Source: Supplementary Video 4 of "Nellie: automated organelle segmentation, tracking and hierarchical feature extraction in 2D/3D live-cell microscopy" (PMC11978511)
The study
The authors present an automated pipeline that segments organelles in 2D or 3D fluorescence timelapses, places markers inside them, links the markers between frames and interpolates the motion of any point in between. They try it on several organelles and microscope types.

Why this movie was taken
It is the widefield example in that set, a 2D timelapse of a cell with fluorescently labelled mitochondria, matching a zoomed region in Extended Data Fig. 3. Grey is the raw mitochondrial fluorescence; any coloured lines or points would be the software's interpolated tracks, not a second label. The large panel is a close-up; the white-framed inset at top right appears to show the same structure in a wider view (the paper does not explain the inset). No treatment is mentioned. Cell line, mitochondrial marker, frame interval and scale are not stated for this dataset, and no clock or scale bar is visible in the first and last frames.

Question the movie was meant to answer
How does the labelled structure move or change shape from frame to frame, and how do any drawn tracks relate to that movement?

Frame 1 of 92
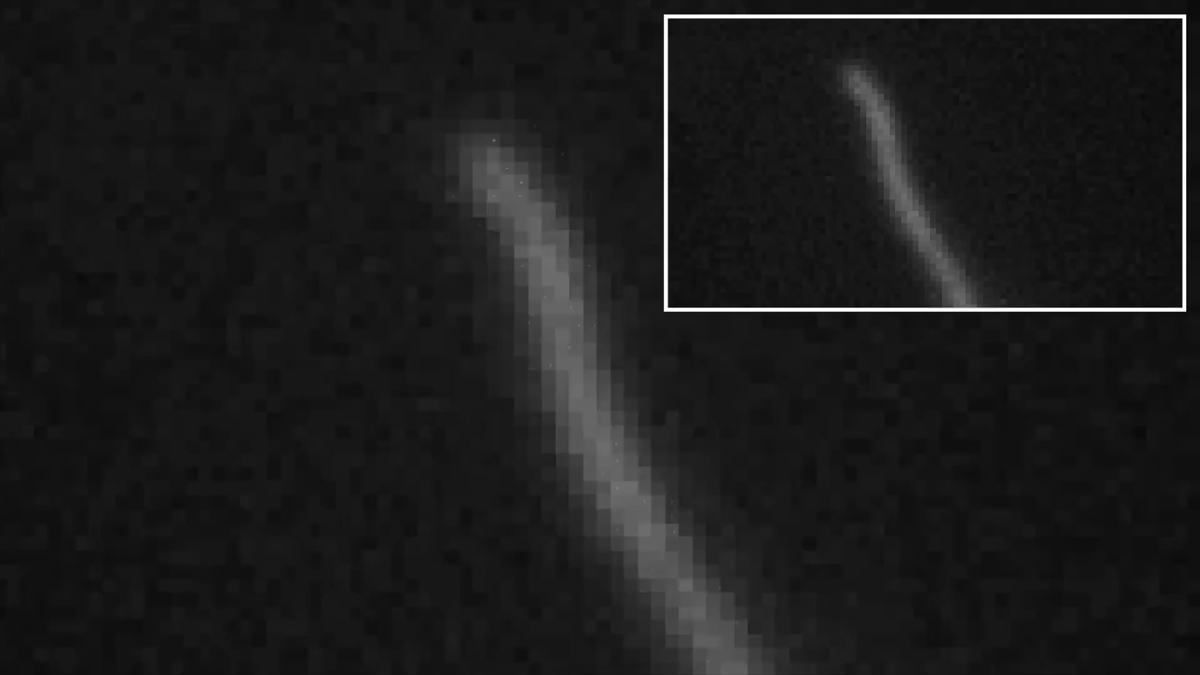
A single mitochondrion reaches into this region as an unbranched tubule with one free end; the rest of it runs out of view, so whether it joins a larger network cannot be judged. A mitochondrion is a double-membraned compartment, with a folded inner membrane that carries the respiratory chain around a matrix. In other animal cells, motors pull such tubules along microtubules, kinesin mostly outward and dynein inward, while actin, ER contacts and tethers push, hold or bend them, and fusion and Drp1-driven fission change their length. A free tip is often where pulling, retraction or fusion shows first.

The movie asks how each part of this tubule moves: whether it slides as a unit, bends sideways, or stretches and recoils at the tip. Software tracks should help separate these, since a uniform label hides sliding along the axis.

For now the tubule is intact and gently curved, with fairly even fluorescence and no gap, constriction or swelling, so nothing suggests fission or fragmentation. The slightly dimmer tip may be thinner or a little out of focus, and widefield blur probably exaggerates the tubule's width. Faint specks on and beside it are probably track starting points, not mitochondrial structures. One frame cannot show movement.

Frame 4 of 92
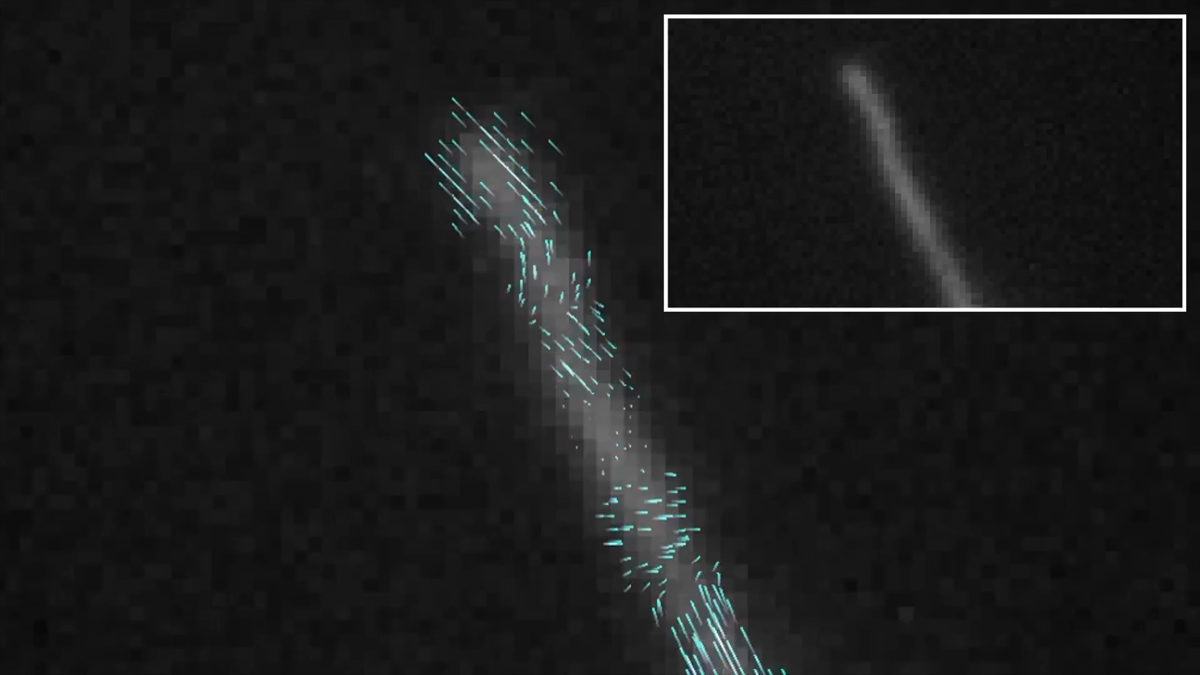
The mitochondrion begins to straighten: its gentle S-bend partly flattens in one step after three unchanged frames. The largest movement is in the mid-to-lower shaft, which shifts sideways by nearly a fifth of the tubule's imaged width, while the stretch just behind the tip moves less than half as far the other way. The tip edges slightly outward. Opposite displacements along one tubule mean bending rather than drift. Rising tension from motors, or easing of a sideways push from actin, the ER or a moving microtubule, could produce it; the movie cannot separate these.

The tracks, now drawn where the specks were, fade toward their starting ends, so they show direction. Those at the tip and near the lower edge of view both run obliquely toward the free end, which gives no support for opposite pulling at the two ends. Those on the lower shaft run sideways, matching its visible shift. The stretch just above has almost no tracks although it visibly moved, so a missing track does not mean a still organelle. With such an even label, axial motion may come from uncertain matching.

The tubule stays continuous, with no evident fission and no measurable change in width or in mid-shaft brightness.

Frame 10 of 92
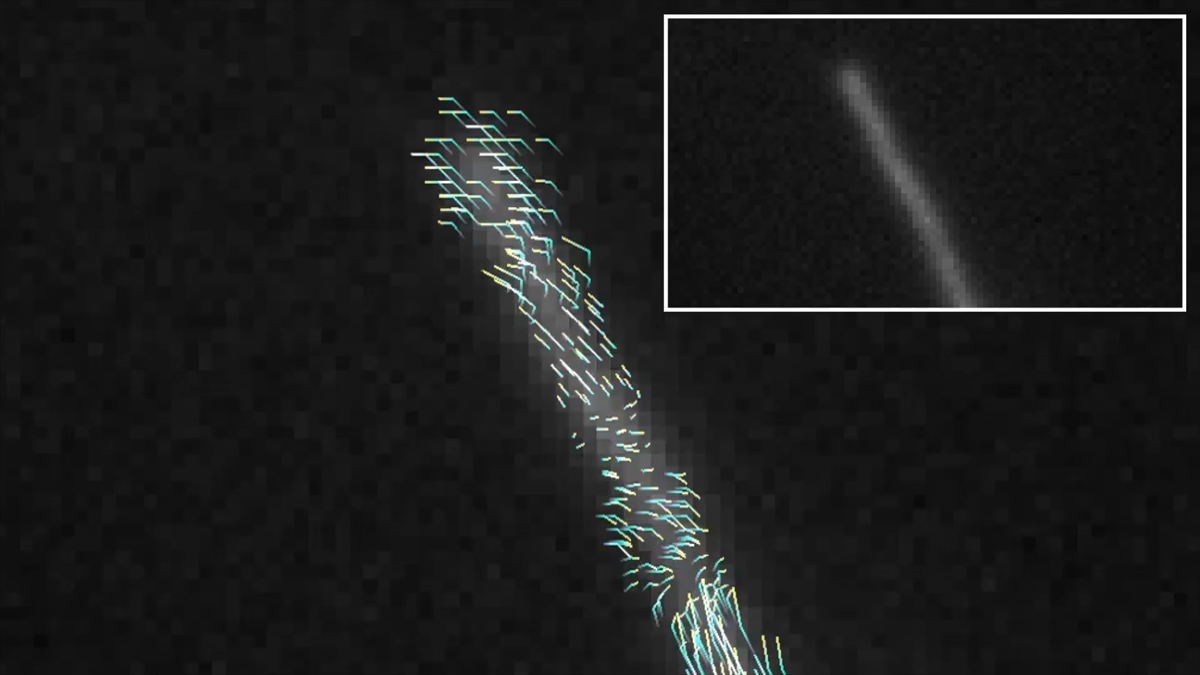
The mitochondrial tubule takes up its remaining kink, becoming almost straight. The part just behind the tip swings to one side and the mid-to-lower shaft shifts about equally far to the other, each by roughly a fifth of the tubule's imaged width, while the tip makes only a small sidestep. This continues the pattern of the first step about a pivot roughly a third of the way down the visible tubule. A flexible tubule under tension, or one released from a sideways contact, would straighten like this; which of these applies remains open.

The tracks gain a second segment that joins the outer ends of the earlier tip lines, so the software reads an outward step followed by a sidestep. The middle, almost trackless before, now has short sideways tracks. This is a gain in tracking rather than new motion there, because that stretch had already shifted in the first step. The visible tip does not advance here, so much of the tracked axial sliding is probably matching uncertainty along an even label.

The image held unchanged before this update, so the stepwise look reflects repeated display of each timepoint, not abrupt mechanics. The tubule remains unbroken, with no constriction suggesting fission.

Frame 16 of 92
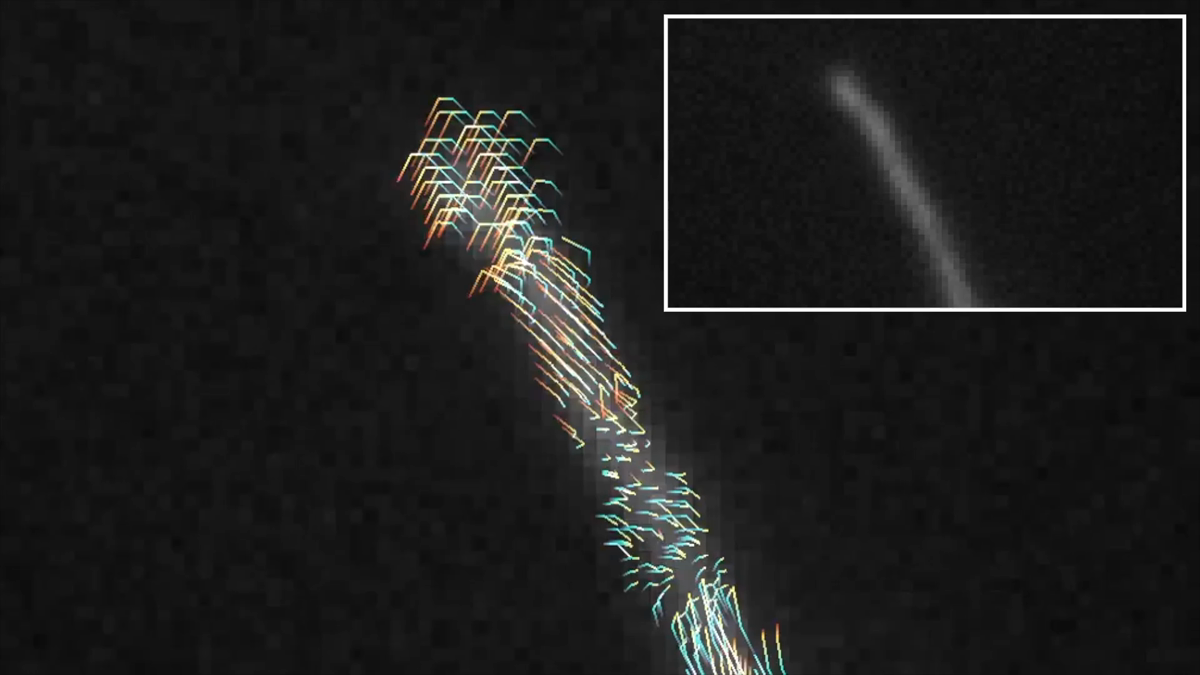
The mitochondrion bends just behind its free end: the tip swings sideways and slightly back, while most of the visible shaft keeps its line. This does not undo the earlier straightening. The S-bend in the shaft has not returned, and the stretch behind the tip moves in the same sideways direction as in the previous two steps, now by more than a fifth of the tubule's imaged width and without a matching shift lower down. The end has swung past the line of the shaft, so near-straightness was a passing state.

The newest track segments add a third leg at the tip, running obliquely back and to the side, which matches the displacement of the visible end. Just behind it, the new segments run along the shaft toward the tip. If both are real, these regions converge at the bend, as when a flexible tubule buckles because its end is held or pushed back while the shaft advances. A sideways pull on the tip by a motor, or a push from the ER or actin, would explain the shape equally well, and axial sliding remains the less reliable part of the tracking.

Farther down, the tracks gain little, so the new motion is mostly local to the end. The tubule stays continuous.

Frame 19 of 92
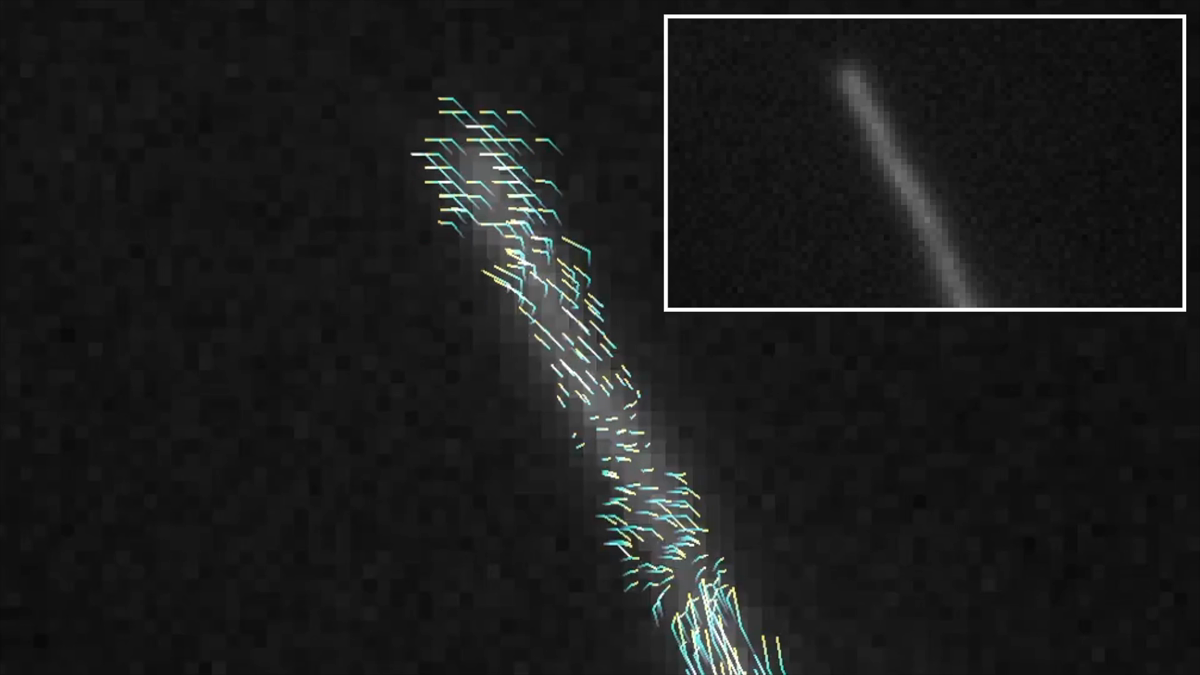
The mitochondrion is nearly straight again: the bend behind its free end has opened, and the tip has moved back sideways and slightly outward while the lower shaft holds its line. Taken at face value, this would be a flexible tubule recoiling elastically, as if a brief pull or push on its end had been released.

The image and tracks argue against calling it a new event. The tubule matches the earlier, nearly straight timepoint along its whole visible length, and even the random grain of the dark background is the same, which a fresh exposure would not repeat. The backward leg added at the tip with the last bend has vanished, as have the latest extensions just behind it, while the two older legs remain in place. A fading trail should lose its oldest segments first, so losing the newest fits playback stepping back to that timepoint.

This is therefore neither a second straightening nor elastic recoil, and no rhythm can be inferred. The tubule remains continuous, with no sign of fission.

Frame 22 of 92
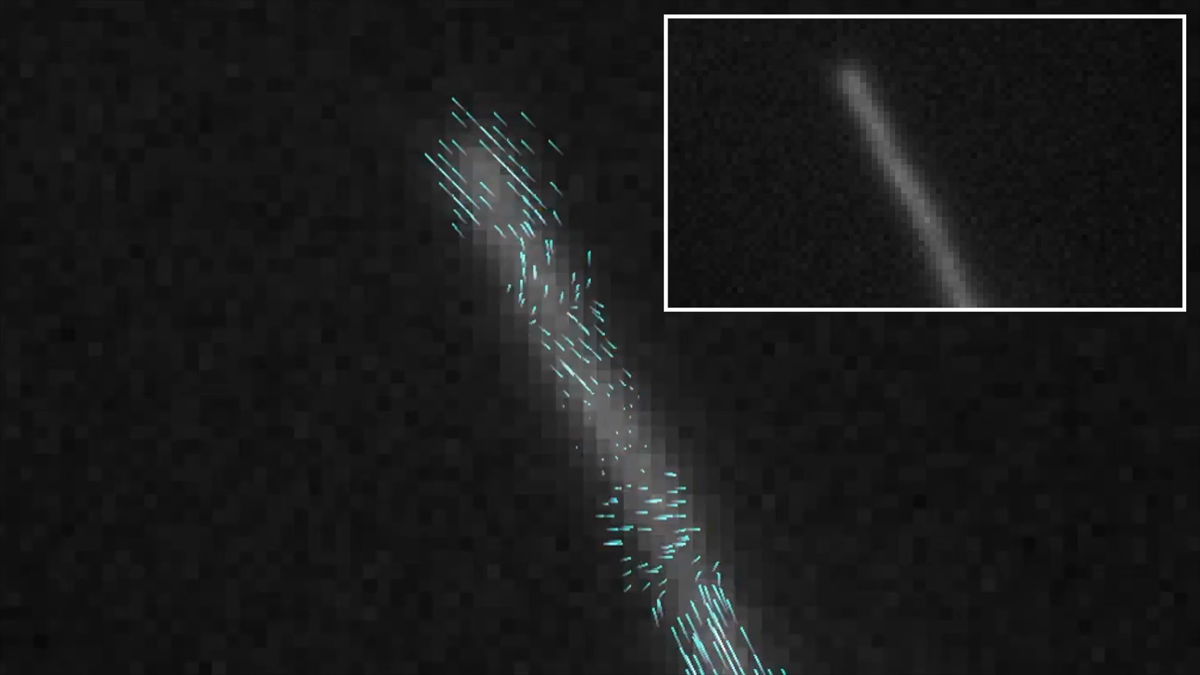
The mitochondrion does not move in this interval: it keeps the nearly straight shape of the replayed timepoint, with tip, shaft and background grain unchanged. Only the overlay changes. The second leg of every track goes at once, leaving the first-interval pattern: oblique lines at the tip, almost nothing in mid-shaft and sideways lines below it. The newest segments have now been lost twice in succession, as backward playback predicts. This time the tracks have dropped back one step ahead of the image, so they no longer belong to the shape beneath them, and the tubule should not be credited with another flexing cycle.

The stripped-down tracks do clarify how the software read the first interval. The tip, the stretch behind it, the middle and the lower shaft each follow a different direction or distance, so whole-cell or stage drift alone cannot explain them. Local bending can, probably from uneven motor pulling, cytoskeletal pushing or tethering along a flexible tubule, although the axial components remain uncertain. The tubule shows no break or constriction.

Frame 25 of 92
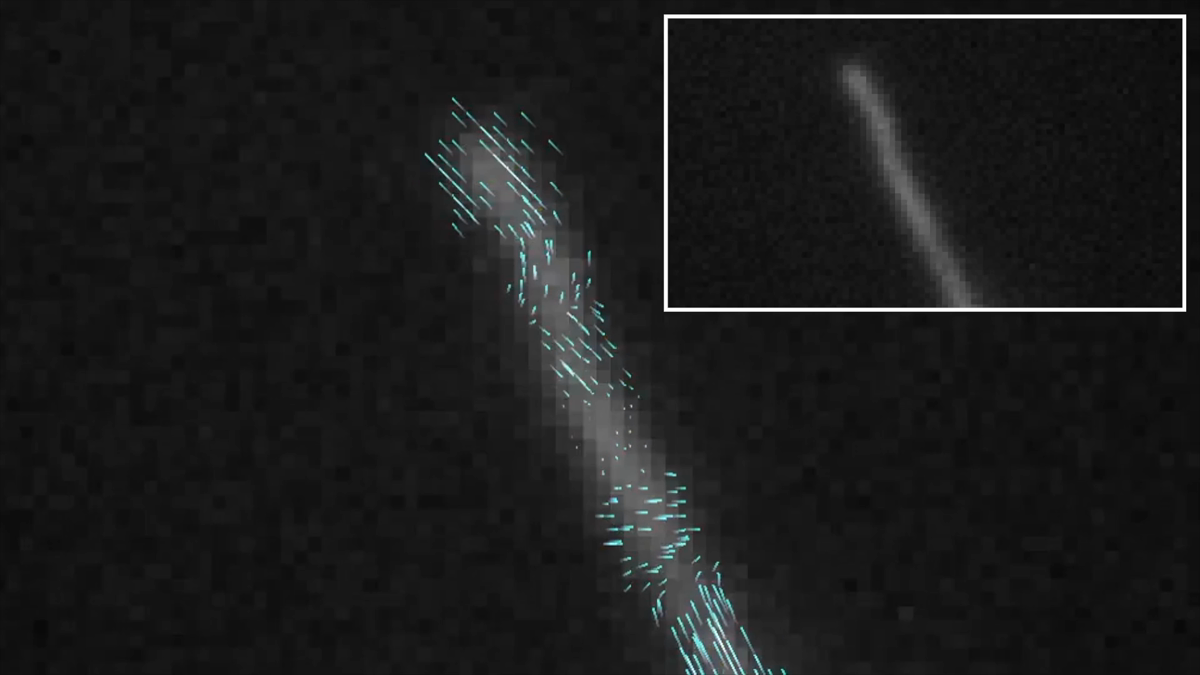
The mitochondrion is back in the slightly kinked shape it had after its first step of straightening. The stretch just behind its free end moves one way and the mid-to-lower shaft moves about equally far the other way, each by roughly a fifth of the tubule's imaged width, while the tip barely moves. This exactly undoes the second step of straightening, and the tubule and background grain both match that earlier timepoint, so it is the recording shown backward, not fresh buckling under motor or cytoskeletal force. The deeper opening S-bend has not been reached. No track gained or lost a leg.

Image and tracks now belong together again, which allows a test of the first interval. The sideways lines on the lower shaft agree in direction with its visible shift away from the opening shape. The stretch just above them carries only dots although it shifted by a similar amount, so the software missed real movement there. The oblique lines at the tip point outward and exceed its small visible advance, so that axial motion stays doubtful. The tubule was therefore mainly flexing, probably by uneven lateral forces along its length. It remains continuous.

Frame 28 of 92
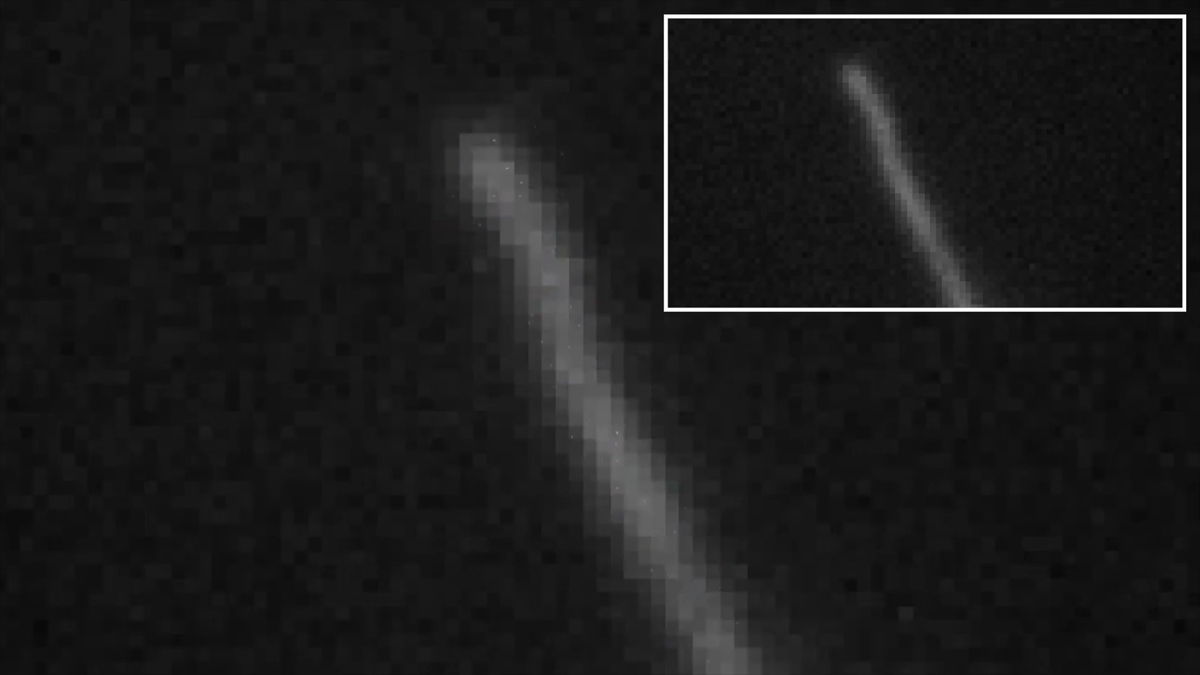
The mitochondrion does not move over this interval: it keeps its slight kink, with the tip, shaft and background grain unchanged. Instead, all the first track legs disappear together, leaving only faint starting specks like those of the opening view. The overlay has again stepped back ahead of the image, so specks that belong to the opening timepoint now lie over the second one. The tubule itself has not returned to its opening S-bend, and nothing here is elastic recovery.

The real evidence so far therefore covers only a few timepoints: the tubule straightens over two steps, then bends locally behind its free end. That is lateral flexing of a continuous organelle, probably under changing motor, cytoskeletal or tethering forces, with no visible fission or clear change in length.

The tubule has the same brightness and width with and without tracks drawn over it, so any impression that it dims or broadens under the overlay is not a change of focus or loss of label.

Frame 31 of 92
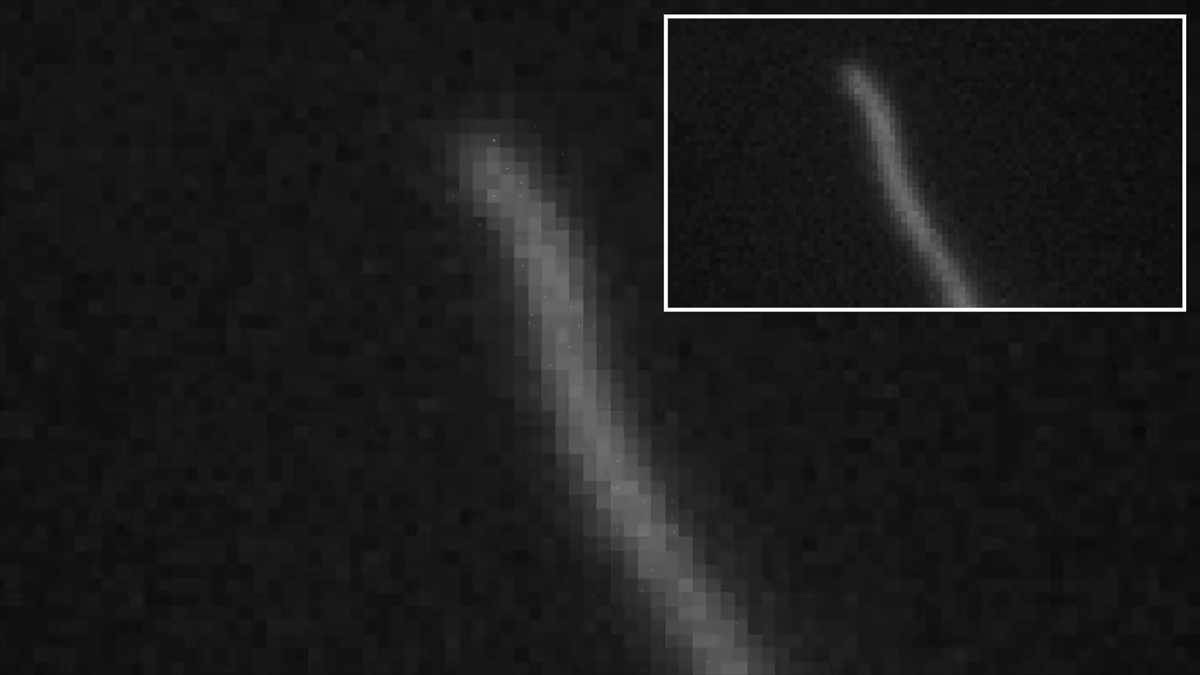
The mitochondrion is back in its opening S-bend. Its mid-to-lower shaft bows to one side while the stretch just behind the tip shifts less, and the other way; the free end moves only slightly and again looks a little fainter than the shaft. The curve overlies the first timepoint along its whole visible length and the background grain is the same, so this is the first timepoint shown again, not a deeper bend or a new buckling event. The movement seen on screen is the first step of straightening run in reverse.

The specks stay put while the tubule moves beneath them because the overlay had already stepped back; image and specks now match as they did at the start. The forward and backward passes together contain four distinct shapes: an S-bend, a slighter kink, a nearly straight tubule and a tubule bent behind its tip. That is too few to tell random jostling from directed pulling. No gap or constriction suggests fission.

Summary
A mitochondrial tubule is a flexible, double-membraned organelle. In other animal cells, motors, cytoskeletal pushing and ER or tether contacts move and shape it. Here one unbranched tubule with a free end starts as a gentle S-bend (frame 1), begins to straighten (frame 4), becomes almost straight (frame 10), then bends locally behind its tip (frame 16). In the first two steps the shaft and the stretch behind the tip move in opposite directions; the tip shifts only slightly until frame 16, when it swings sideways and back. No step exceeds about a third of the tubule's imaged width.

From frame 19 the same recording runs backward, down to identical background grain: frame 19 repeats frame 10, frames 25 and 28 repeat frame 4, and frame 31 repeats frame 1. At frames 22 and 28 only the tracks change. The rest of the file replays this cycle twice more, so all 92 frames hold four timepoints and no second flexing cycle.

The tubule stays continuous, with no visible fission, fusion, swelling or branching. What drives the bending is unknown, and without a stated frame interval it has no rate.

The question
Partly answered. The tubule changes shape mainly by sideways flexing: frames 1 to 10 show straightening, and frame 16 shows the local bend. The tracks follow this in outline. They add a leg as each new shape appears (frames 4, 10, 16) and lose legs, newest first, as playback reverses, twice stepping back ahead of the image (frames 22 and 28). Neighbouring stretches have different directions, which fits bending better than uniform drift. The sideways tracks on the lower shaft agree with its visible shift, but the stretch above it moved with almost no track. The oblique tracks at the tip exceed its visible advance, and some endpoints lie outside the tubule's bright edge. Sliding along the axis therefore cannot be verified with this even label, and the tracks do not identify the forces.

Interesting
First, the tubule flexes with almost no measurable change in visible length: from the tip to a fixed line low in the view, its contour varies by little more than 1%, and the slack taken up in straightening is under 1%. Bending alone can explain the shapes without stretching or contraction, although tilt out of focus and exchange with the unseen part are not excluded. Volumetric imaging with photoactivated matrix marks would test this.

Second, the stretch behind the tip moves the same way in all three steps and by growing amounts, while the lower shaft settles by the last. A sustained sideways pull or push near the end is possible, but confidence is low from four timepoints. In Xenopus melanocytes, microtubules pass their jitter to mitochondria and F-actin restrains them (PMC10008531). Imaging microtubules and actin alongside, then disrupting each, would separate these influences.

Third, the visible pivot of the straightening lies about a third of the way down the tubule, but the nearly trackless stretch of the first interval lies lower, where the shaft shifted by over a tenth of its imaged width. That gap is probably a limit of matching at very small displacements, not a held point. The visible mismatch is clear; its cause is not. Simulated bending tubules with known motion would show whether the tracker misses such shifts.

